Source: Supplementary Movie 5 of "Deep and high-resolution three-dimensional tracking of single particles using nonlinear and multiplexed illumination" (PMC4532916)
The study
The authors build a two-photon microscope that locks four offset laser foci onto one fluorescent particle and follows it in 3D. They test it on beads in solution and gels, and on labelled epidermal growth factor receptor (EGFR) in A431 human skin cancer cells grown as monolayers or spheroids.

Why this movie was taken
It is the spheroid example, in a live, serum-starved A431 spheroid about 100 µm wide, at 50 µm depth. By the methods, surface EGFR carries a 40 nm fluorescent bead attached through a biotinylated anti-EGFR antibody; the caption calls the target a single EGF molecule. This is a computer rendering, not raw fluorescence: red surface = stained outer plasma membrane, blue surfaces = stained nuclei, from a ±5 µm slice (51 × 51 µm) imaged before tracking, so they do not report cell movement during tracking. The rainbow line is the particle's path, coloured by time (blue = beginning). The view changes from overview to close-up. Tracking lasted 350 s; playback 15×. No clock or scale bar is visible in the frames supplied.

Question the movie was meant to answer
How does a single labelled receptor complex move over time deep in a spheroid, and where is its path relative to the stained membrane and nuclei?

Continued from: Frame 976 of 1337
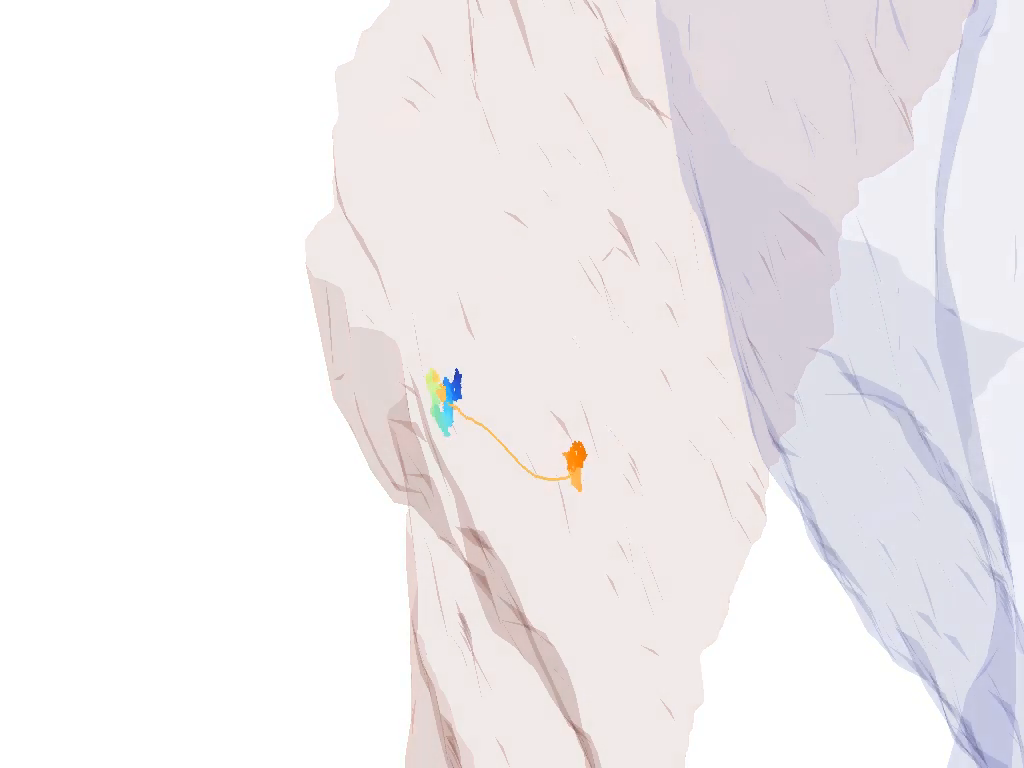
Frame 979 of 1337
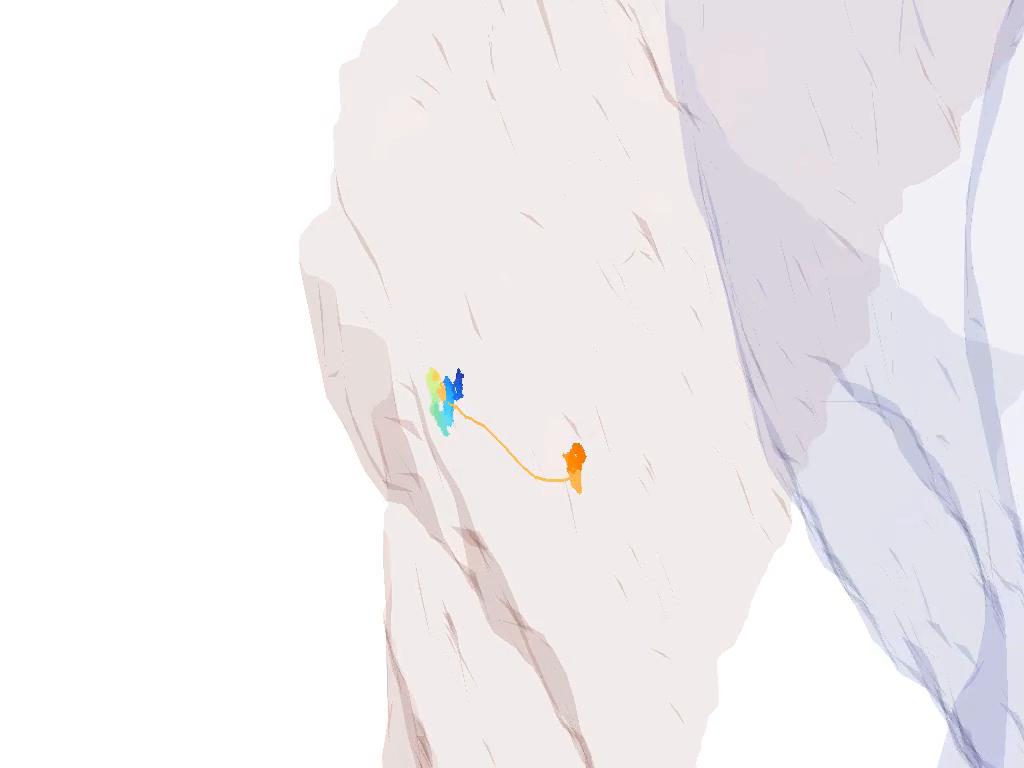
The EGFR complex shows no movement because its track was already complete: no position is added within the compact cluster where the fast run ended, and no new limb leads toward the nucleus or back to the starting site. This stillness belongs to the finished drawing, not to the receptor, so it cannot tell us whether the complex is tethered, caged by the cytoskeleton or confined in the membrane.

The nearest nucleus now seems slightly farther from the complex, but nuclear and membrane edges shift with the changing viewpoint while the track keeps its shape. Because the map predates tracking, this cannot be a nucleus retreating or a cell spreading, and it does not settle whether the receptor has been internalised.

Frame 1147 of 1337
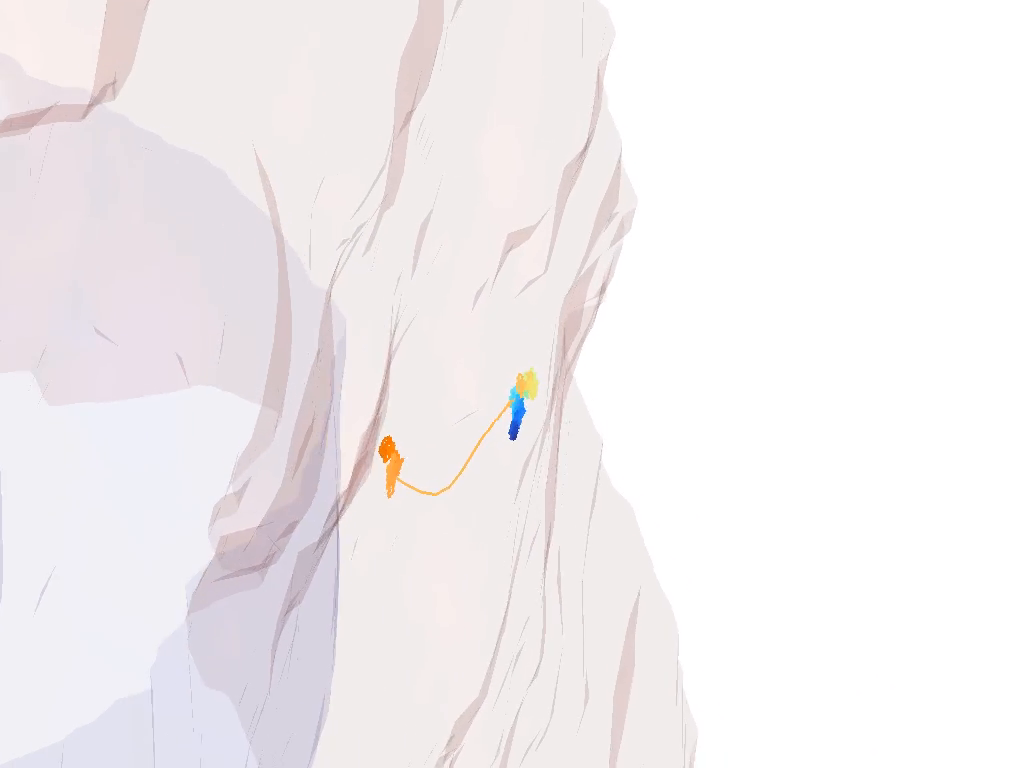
The EGFR complex makes no new run. Its track gains no limb and no later time coding, because recording is over and only the view swings around; this is not evidence of a longer pause.

The turn does help with depth. The early wandering spreads broadly when the membrane is seen nearly face-on but collapses to a narrow rod when seen edge-on. The complex therefore first moved within a thin layer roughly parallel to the outer membrane, which strengthens the case for hindered diffusion in the membrane, or in the cortex just beneath it. The fast run leaves that layer and points toward the nuclear side from opposite viewpoints, so its inward component is real. It also bends strongly on the way, which the earlier viewpoint had flattened.

Motor transport of an endosome now looks more likely, but the endpoint still lies near the stained membrane's inner edge. Movement along an infolded membrane, or re-locking onto another bead, remains possible. The second cluster stays elongated from every side, mostly along the microscope's depth axis, so axial tracking error could contribute.

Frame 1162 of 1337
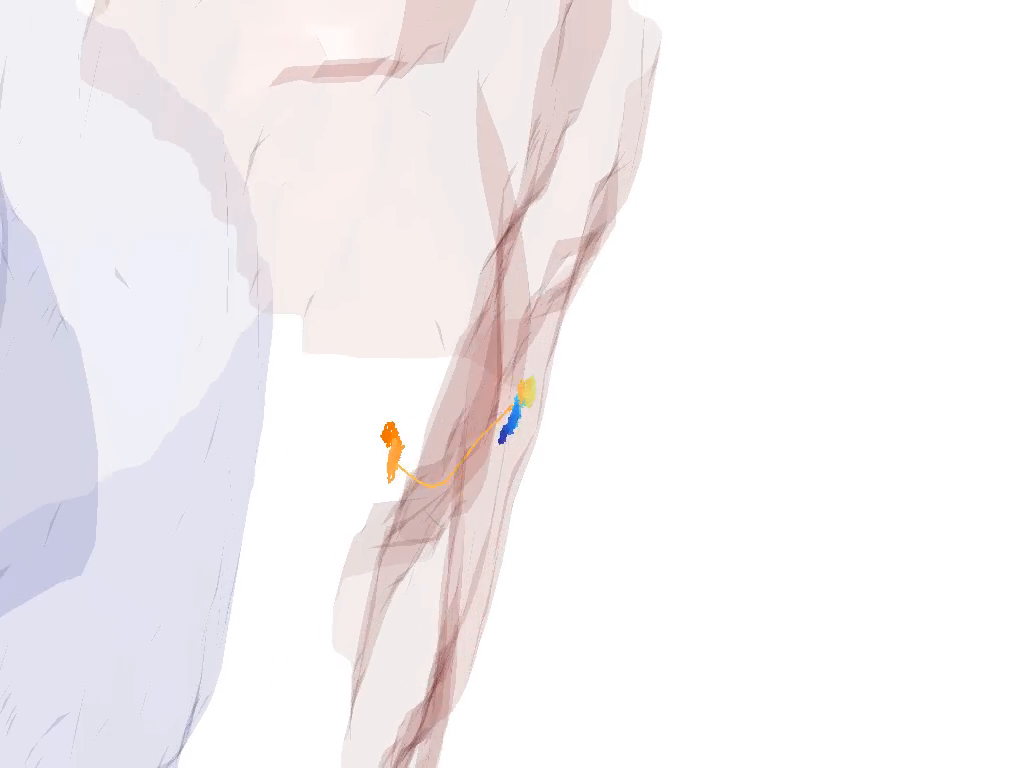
The EGFR complex makes no new movement, as its track gains no length, but the turning view now shows where that movement took place. With the outer membrane nearly edge-on, the early wandering lies within the stained membrane layer and runs along its slant. This fits hindered diffusion in the plasma membrane or the cortex beneath it. The fast run crosses to the layer's inner side, and the second cluster sits clear of it, in the nucleus-free space and still well short of the nearest nucleus. My earlier remark that the endpoint lay near the membrane's inner edge reflected an oblique view.

An endosome carried inward through peripheral cytoplasm is now the best reading, with uptake probably occurring before the run, though no pit or vesicle is visible. Movement along a poorly stained border between cells, re-locking onto another bead, or cell movement since the map was recorded could still mislead. The gap widens through rotation, not nuclear retreat.

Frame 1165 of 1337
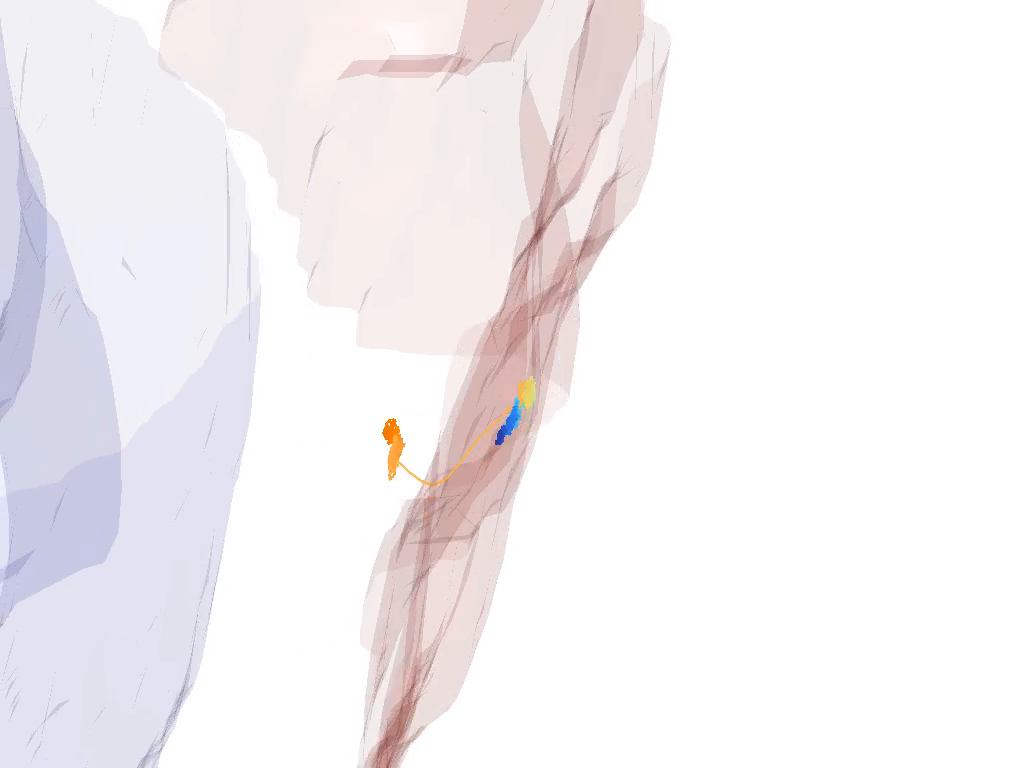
The EGFR complex makes no new movement, since its track gains no length or later time coding. Only the viewpoint turns, and the wider gap to the nearest nucleus comes from that.

The early wandering stays within the membrane layer and follows its slant, while the second cluster stays clear on the inner side, which supports slow movement in the membrane or cortex followed by a fast inward run. The run bends where it leaves the layer's inner edge, as a carrier might if it followed a curved microtubule beneath the cortex, though that is a guess and re-locking onto another bead remains possible.

The earliest positions and the point of departure lie at opposite ends of the wandering zone in this view. The way back was therefore only partial, and the complex kept a net shift along the membrane, probably well over half a micrometre, so slow cortical flow or cell drift is less firmly excluded.

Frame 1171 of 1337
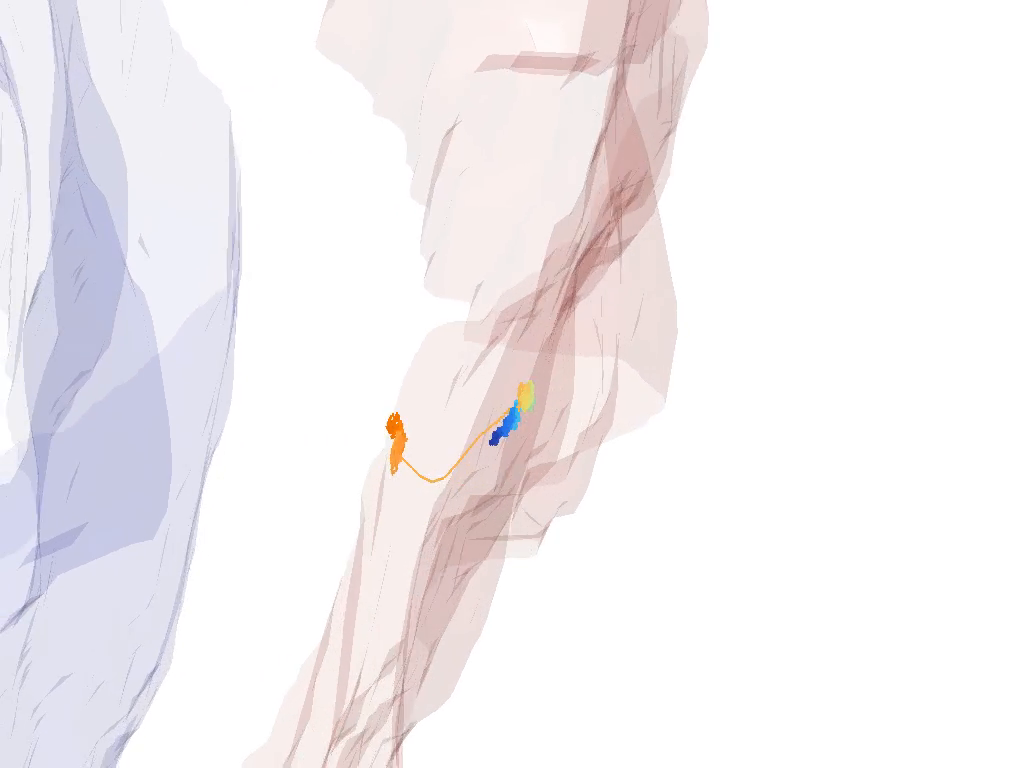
The EGFR complex makes no new movement: its track gains no length or later time coding and keeps its two clusters and single curved run. The pause at the inner site is therefore neither extended nor broken.

The outer membrane now opens from a nearly edge-on band into a broader face, and its pale inner margin comes to lie over the second cluster. This does not mean that the receptor has recycled to the surface. The membrane spreads with the turning view while the track hardly changes, so the overlap probably comes from membrane at another depth in the slice. The earlier, narrower view remains the better test, and there the cluster lay clear on the cytoplasmic side.

Early wandering still overlies the membrane's denser middle, which fits hindered motion at the surface or in the cortex. Inward carriage in an endosome stays the leading reading, but this view shows that the clearance depends on angle, so I would hold it a little less firmly.

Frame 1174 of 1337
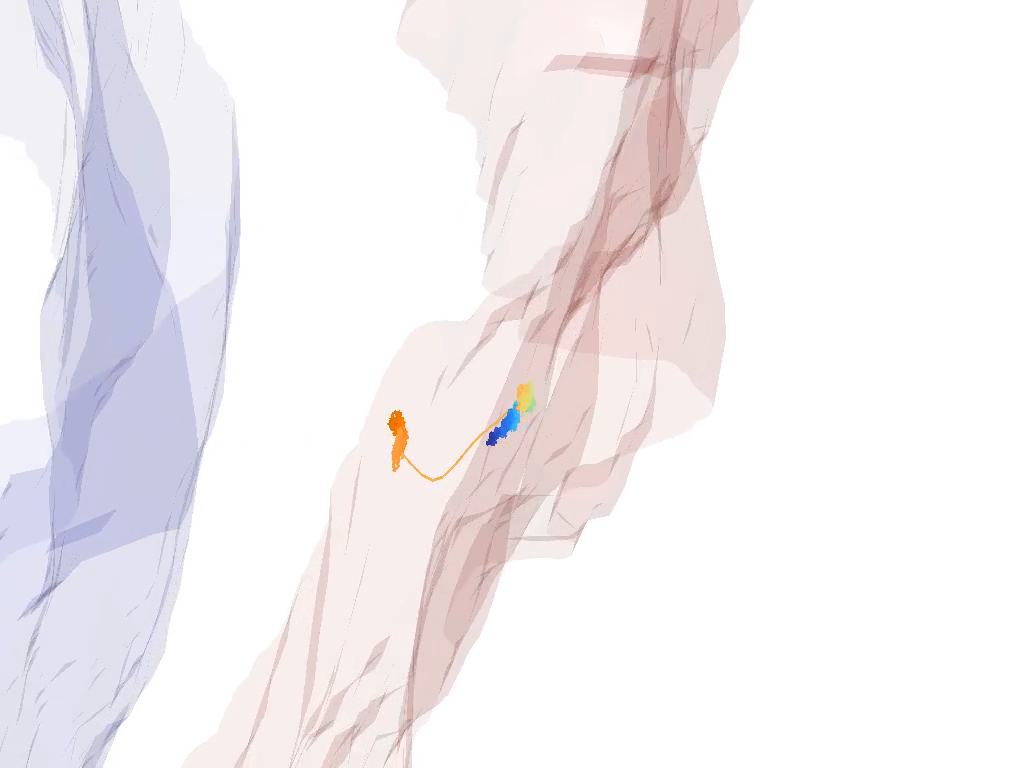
The EGFR complex makes no new movement: its track gains no length or later time coding, so the pause at the inner site is neither extended nor broken. The two clusters keep almost the same spacing from each other and from the nearest nucleus, while the membrane map opens further as the view turns.

The whole path, including the fast run and second cluster, now falls within the membrane's outline. That does not place the receptor back at the surface, because the broad pale area is probably sheet at other depths in the slice, seen obliquely. The same caution applies to the early wandering. I took its position over the membrane's denser middle as support for surface or cortical motion, but that density comes from overlapping transparent surfaces and is weak evidence. The nearly edge-on views remain the better test, and they still favour slow movement in or near the membrane, then probable inward carriage in an endosome.

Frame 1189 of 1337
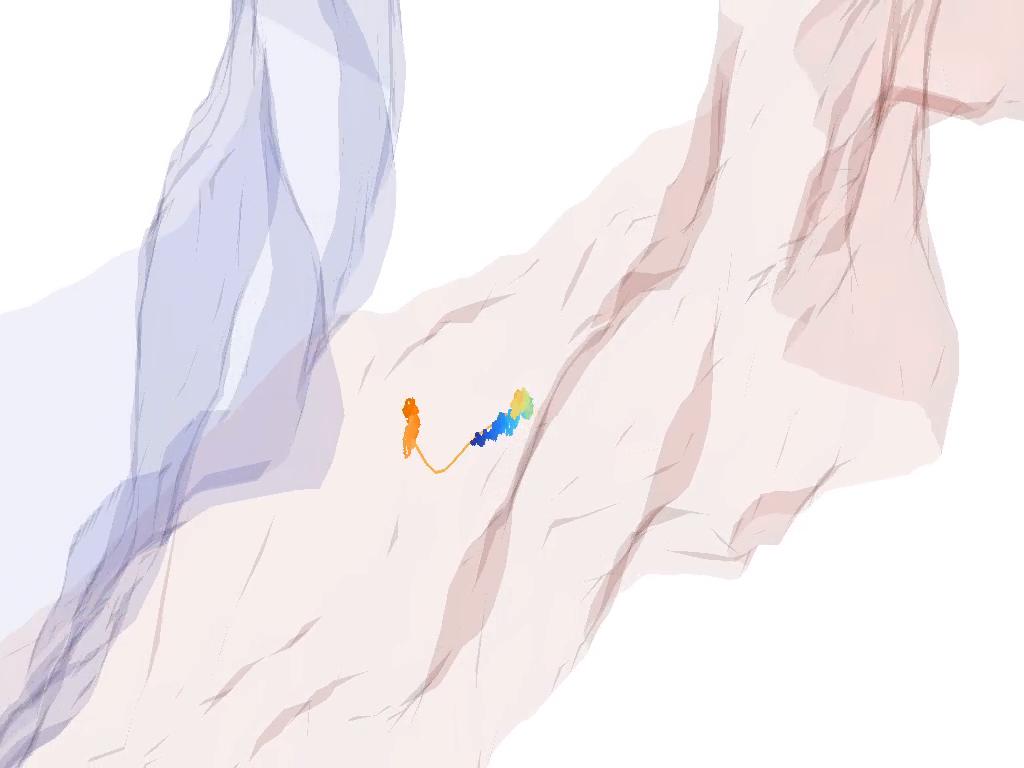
The EGFR complex makes no new movement. Its two clusters, connecting run and time coding stay the same while the view swings further toward the face of the outer membrane, so the pause at the inner site is neither extended nor broken. The nearest nucleus now seems closer to the second cluster and overlaps the membrane, but its surfaces turn together with the map, so no nucleus has moved outward.

One correction: I held the inward reading less firmly at frame 1171 because the clearance depended on angle, but that was too cautious. Turning the view can hide a gap between two structures but cannot easily create one, so the clear separations from stained membrane and nucleus seen nearly edge-on still count. Poorly stained membrane remains the main loophole, along with re-locking onto another bead.

The run now seems to leave from the earliest positions, but the time coding puts its departure at the later end, so it probably just passes across them in this view. Inward carriage in an endosome remains the leading reading.

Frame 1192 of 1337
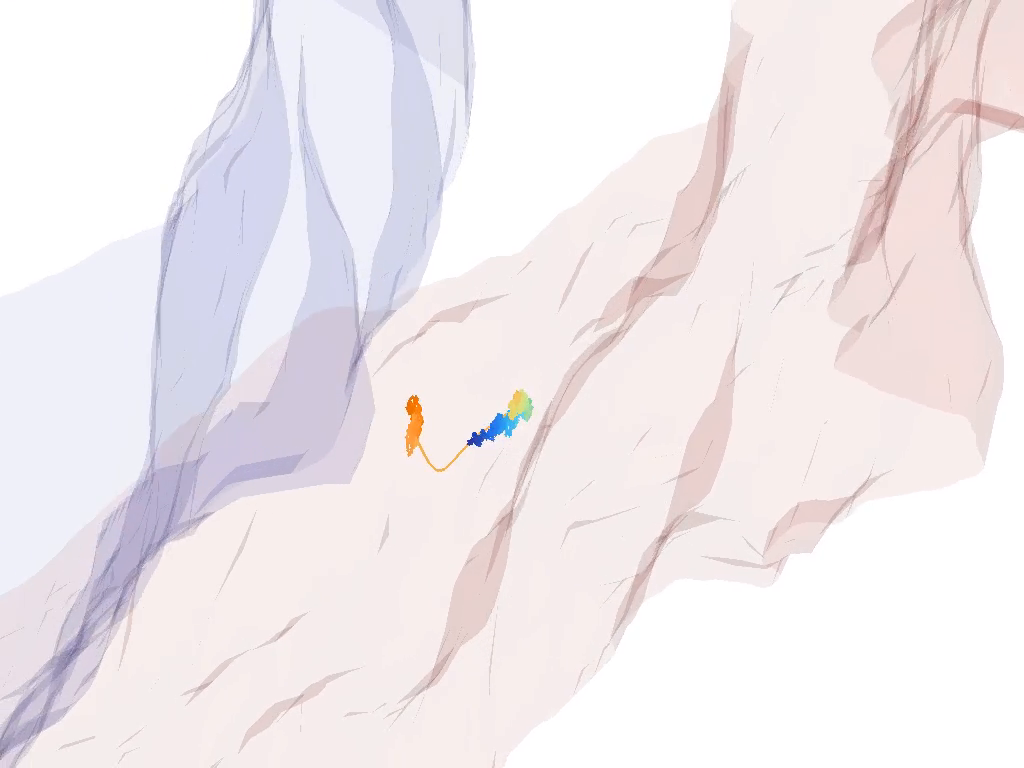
The EGFR complex makes no new movement: its track gains no length or later time coding, and the membrane folds and nuclei shift only because the view turns slightly.

The track's time order does refine what the complex did at each site. Along the first cluster the earliest positions lie at one end, mid-phase positions reach the other, and the last ones before the run overlap a little short of that far end. This suits an excursion followed by a partial return, as slow hindered diffusion would give, with some net shift left over. Positions in the second cluster run from earlier, near arrival, to later, at the opposite end. I suggested that axial tracking error could contribute to this elongation, but error alone should not sort positions by time, so slow real displacement is more likely. A loosely held endosome carried by the surrounding cytoskeleton would fit, as would slow drift of the cell or stage. The clusters point in different directions here, which argues against one steady drift throughout.

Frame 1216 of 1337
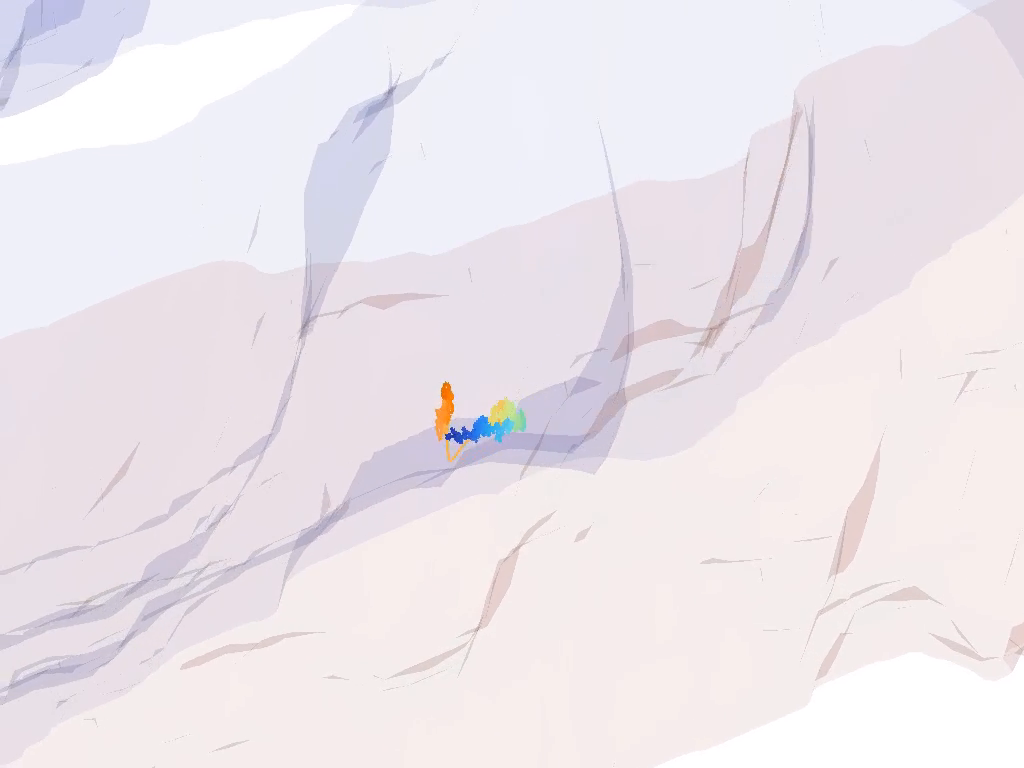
The EGFR complex makes no new movement, as its track gains no length or later time coding, but the turning view separates its two modes of motion more clearly. As the outer membrane opens toward its face, the early wandering broadens while the gap between the two clusters roughly halves. The wandering therefore lies largely along the membrane, and much of the fast run lies across it. That strengthens slow motion in the membrane or cortex followed by inward carriage, probably in an endosome, although re-locking onto another bead could give the same geometry.

The run now meets the first cluster beyond the earliest positions, supporting my view that it merely passed across them rather than starting there.

A nuclear surface now overlaps the whole track, but only in projection. The receptor has not entered the nucleus: earlier views showed a clear gap, and a 40 nm bead with its antibody should be too large for nuclear pores.

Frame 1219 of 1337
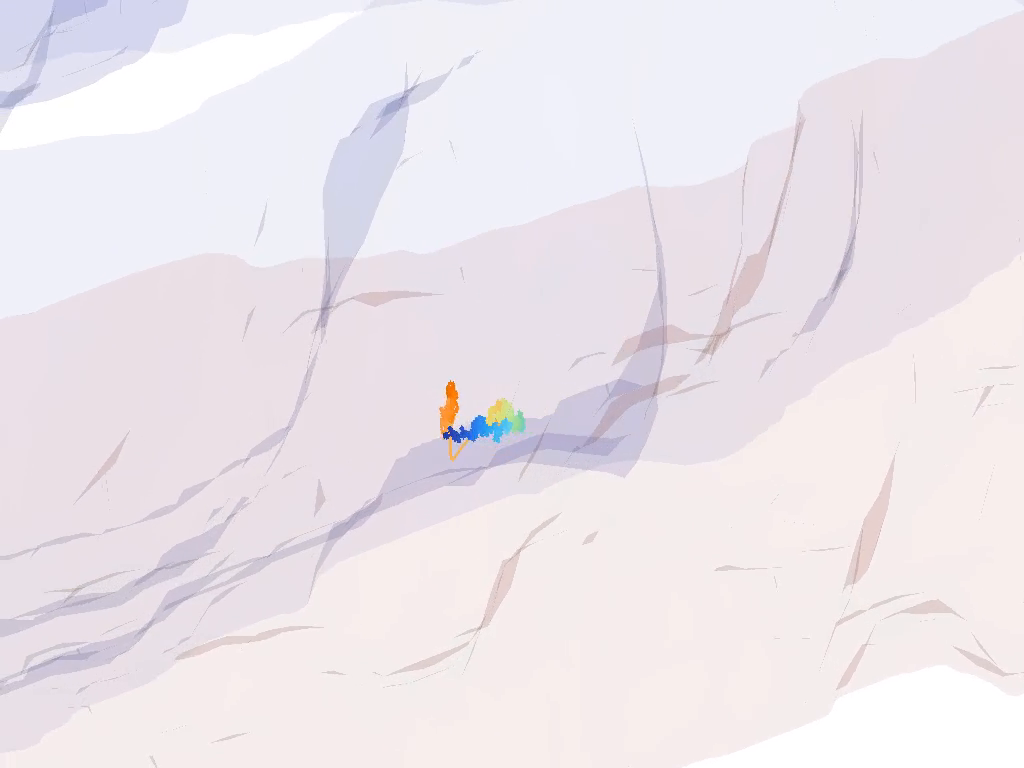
The EGFR complex makes no new movement: its track gains no length or later time coding, and the membrane and nuclear surfaces slide past it only because the view turns a little further.

This angle looks partly along the fast run, and it still shows the complex turning. The run emerges from behind the first cluster, continues to a sharp vertex, then doubles back to the start of the second cluster. Foreshortening exaggerates the angle, but a straight path would stay straight from every side, so the bend near the run's inner end is real. An endosome could turn this way by following a bent microtubule or switching to a crossing one, though no filament is visible. A bent path is also harder to explain as a single jump onto another bead, which should draw a straight link. That slightly favours real transport, although a searching tracker or path smoothing could also add a bend.

